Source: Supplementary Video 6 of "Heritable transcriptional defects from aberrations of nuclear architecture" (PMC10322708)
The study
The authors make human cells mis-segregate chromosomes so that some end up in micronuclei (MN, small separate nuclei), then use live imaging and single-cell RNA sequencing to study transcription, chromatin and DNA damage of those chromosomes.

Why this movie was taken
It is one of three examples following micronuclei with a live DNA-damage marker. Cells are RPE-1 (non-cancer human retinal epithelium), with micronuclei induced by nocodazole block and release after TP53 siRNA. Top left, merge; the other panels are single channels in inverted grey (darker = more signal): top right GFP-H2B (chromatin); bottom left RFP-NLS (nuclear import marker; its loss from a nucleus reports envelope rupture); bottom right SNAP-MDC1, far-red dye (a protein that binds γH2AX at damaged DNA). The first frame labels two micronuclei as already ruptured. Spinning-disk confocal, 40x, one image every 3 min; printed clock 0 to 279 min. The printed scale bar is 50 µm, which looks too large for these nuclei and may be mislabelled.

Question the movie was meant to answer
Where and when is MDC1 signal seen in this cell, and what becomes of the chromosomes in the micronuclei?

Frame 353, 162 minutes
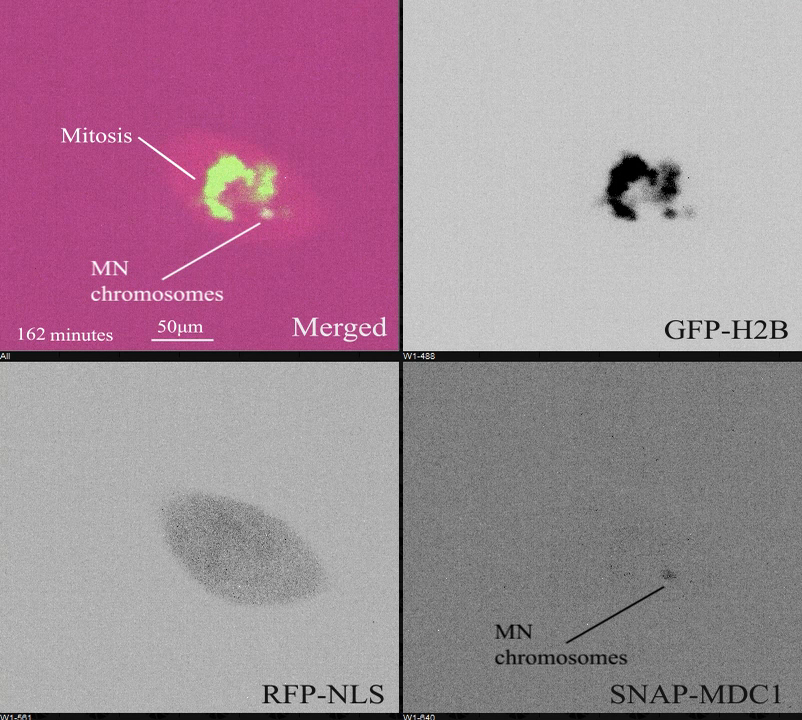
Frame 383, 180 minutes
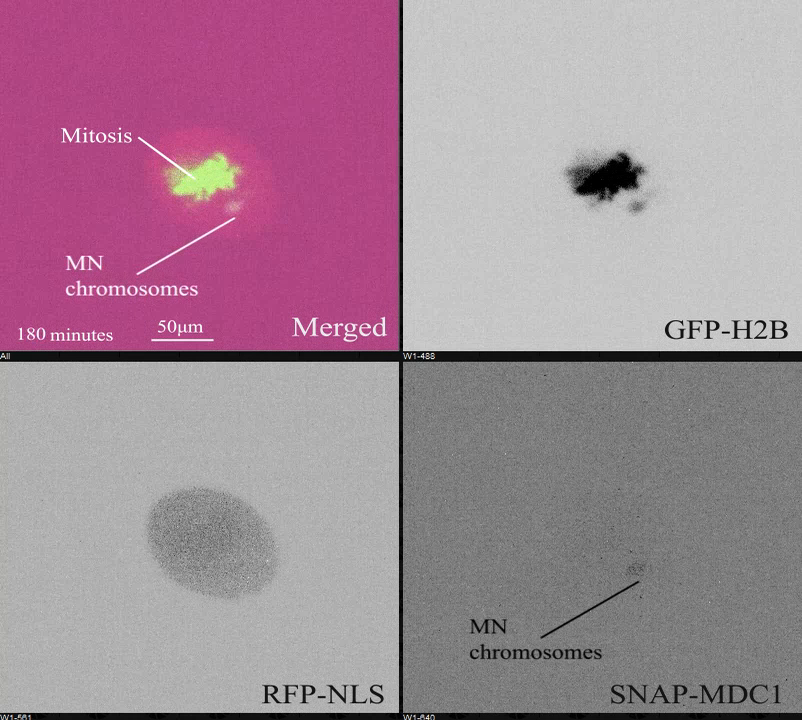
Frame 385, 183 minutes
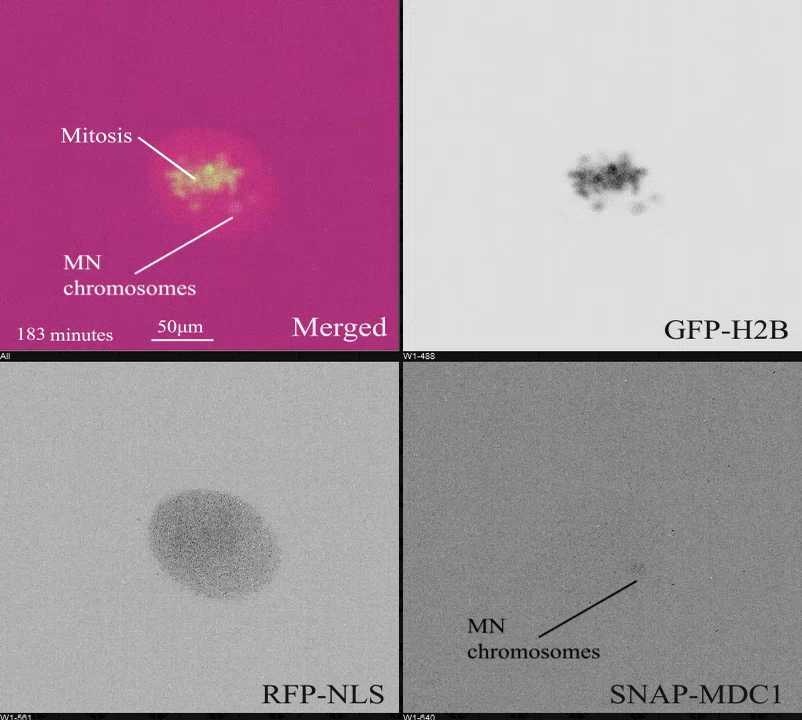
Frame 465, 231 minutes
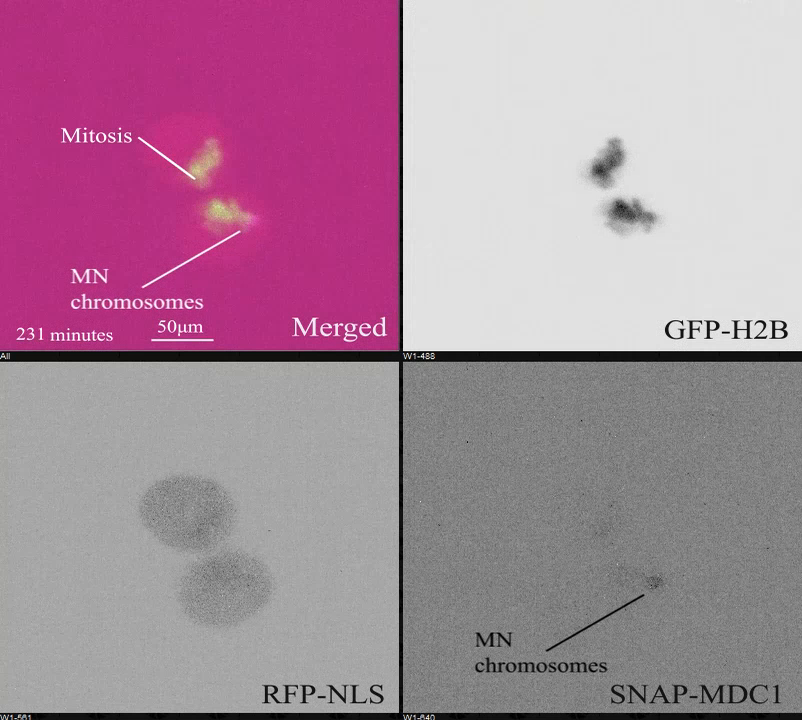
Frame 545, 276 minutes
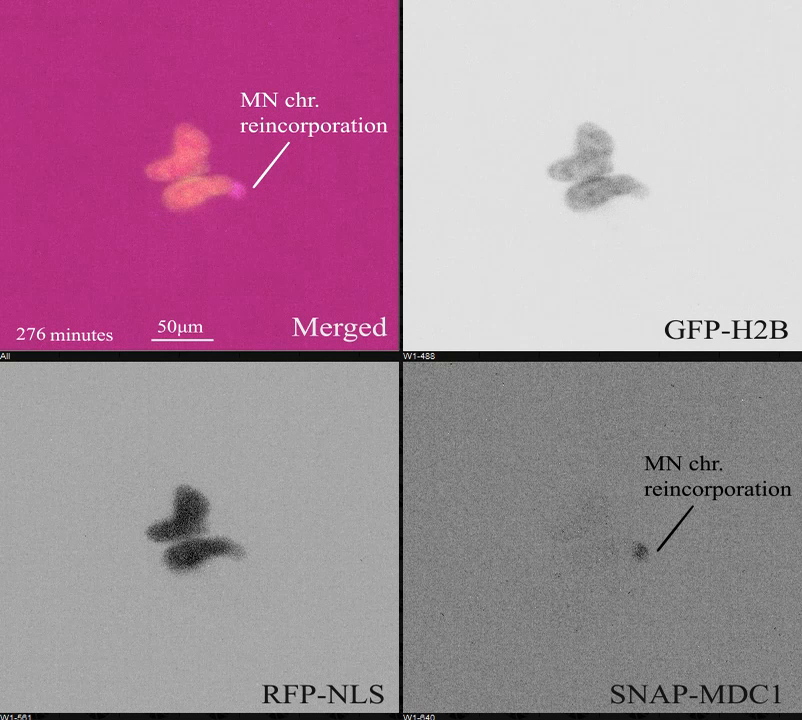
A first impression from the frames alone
MDC1 on micronuclear chromatin has a second loading step, late in metaphase and through anaphase. Frames: after first appearing at 159 to 162 minutes, the MDC1 focus stays modest while the cell waits in metaphase (clock 183 to 201). It then becomes clearly stronger just before and through chromosome separation (about 216 to 237), while the H2B of the same body does not brighten. Knowledge: MDC1 binds γH2AX, so release from the nucleus at envelope breakdown explains the first loading. Inference: release alone does not explain a later rise about an hour after MDC1 became available. Possible causes are γH2AX spreading, new breaks made in mitosis (nuclease or spindle-force damage to under-replicated DNA), chromatin opening, or a kinase and phosphatase change near anaphase. The far-red display is rescaled at 183, so only the rise after that point counts.

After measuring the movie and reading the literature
Damage marker jumps on micronuclear chromosome at anaphase
In two filmed cells, a chromosome from a ruptured micronucleus gained the DNA-damage marker MDC1 a little when mitosis began and at least twice as much around the time the chromosomes separated; the ordinary chromosomes also gained MDC1 then, so new damage is not needed to explain it, but the cause was not tested.

What is untested comes first: these movies have no gammaH2AX channel, no metaphase arrest and no raw stacks, so the cause of the rise cannot be settled. What is seen is the rise itself, clear in 2 of 3 cells.

When this cell enters mitosis, MDC1 leaves the nucleus and settles on a chromosome body from a ruptured micronucleus. On one unchanged display scale (183-225 min) the focus stays near 623 noise units through metaphase (SD 83, ten time points), then reaches 816 at 216 min, 1059 at 219 when the chromosomes visibly part, and 1437 at 225. H2B of the body stays flat to 219 min, so MDC1 per chromatin is up about 1.7-fold there; after that the body touches the other chromosomes and the ratio is lost. The first reader missed a second display change at 228 min. Part of the rise is recovery, because metaphase lies below the early peak of 871, and one background choice shows a gradual start near 204 min.

Video 5 repeats it. The focus appears at 156 min (542-603), dips to about 270, is 766 at separation (186 min) and jumps from 818 to 1785 between 189 and 192 min. The wait from envelope breakdown was about 30 min there and 60 min here, so the rise goes with separation in both; two cells cannot prove the link. In Video 5 body H2B also dimmed during the dip, so focus may contribute. Video 4 is weaker: its focus only regains its early level through anaphase and exceeds it as nuclei re-form.

Ordinary chromosomes also gain MDC1 after separation in 3 of 3 cells, including the sister set in Video 5. The simplest inference is that MDC1 binding is generally restored at mitotic exit and is strongest where damage is already marked. New damage is not required. Against this, the focus leads the other chromosomes by one or two frames in 2 of 2 cells, and begins to rise a frame before visible separation. A damage-specific step, such as the mitotic replication damage reported by Umbreit 2020, therefore remains open, and sparse focal planes may enlarge the step.

The paper says some micronuclear chromosomes are labelled after envelope breakdown; its Extended Data Fig. 9c shows the pattern without comment, possibly from the Video 4 cell. What is left as new is the measured two-phase course and its bulk-chromosome control. Two mitotic MDC1 papers were not opened.

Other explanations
1. Lesion-specific rise (new breaks, gammaH2AX spread, aberrant mitotic replication): about 25%, may add to the main cause. For: focus leads bulk in 2 of 2 cells; Umbreit 2020 reports damaging mitotic replication on micronuclear chromosomes. Against: bulk gains too in 3 of 3; steady accumulation through metaphase is not seen in Video 5, though a gradual start near 204 min here would fit it. Needs gammaH2AX or EdU: not available.
2. Optics: three planes 2 um apart; a tall mitotic cell may hide part of the body. About 20% as main cause, probably contributes. For: in Video 5 body H2B also fell while free (108 to 85) as MDC1 dipped 603 to 267; the focus becomes rounder and sharper; 228-231 dip here. Against: here H2B is flat to 219 while MDC1 rises 1.7x (1 cell); Video 5 cannot test this after 177 min because the body merges with the plate. Needs raw stacks: not available.
3. Display rescaling: excluded for 183-225 min here and for the Video 5 rise; it does affect 228-237 min here.
4. Nuclear import: about 5% for the onset, since RFP-NLS is still diffuse at 222 min; likely for the later slow bulk rise.

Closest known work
Nearest: PMC10322708 (source; opened by passages): same movies, the event shown in ED Fig. 9c. New here: the measured two-phase time course and the parallel gain on ordinary chromosomes.
PMC10307639 (Lin 2023; opened by passages): live CIP2A on ruptured micronuclei through mitosis; damaged fragments stay clustered and enter one daughter. Same chromosome fate; no MDC1 time course in the passages read.
PMC7347108 (Umbreit 2020; opened by passages): second wave of damage from mitotic DNA replication on bridge stubs or micronuclear chromosomes. A rival cause; no MDC1 timing in the passages read.
PMC6858307 (MDC1 PST repeats; opened by passages): MDC1 binds chromatin without H2AX or damage; mitotic phosphorylation blocks RNF8 and 53BP1 recruitment. No anaphase MDC1 time course in the passages read.
PMC9288427 and PMC10937182: seen in search only, not opened. Giunta 2010 and Leimbacher 2019 on mitotic MDC1 are cited in these papers but were not opened and could contain the result.

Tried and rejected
Rescaling as cause: rejected for 183-225 min. Brighter chromatin as sole cause: not supported to 219 min in the main movie, untestable in Video 5. Elapsed time since breakdown: not favoured, on two cells only. Video 4 as a clean repeat: rejected. Its focus peak over surroundings is 30-33 at 306-312 min, 13-17 at 318-324 merged with the plate, 25 at 330, 32 at 336-342, 55-65 at 348-360: through anaphase it only regains its early value, and exceeds it once nuclei re-form. A check peaks at 288-300 and from 366 min, and one of two at 360, fall on drawn outlines or wrong objects and are not used. Also discarded: tracks on annotation lines or off the focus (a check at 213 and after 237 min; a check at 222 and 225) and one Video 5 value of 518. The Video 5 plot in a check is shifted 3 min because two time points merged; times here are from the printed clock. The second, MDC1-negative micronuclear body was not measured.

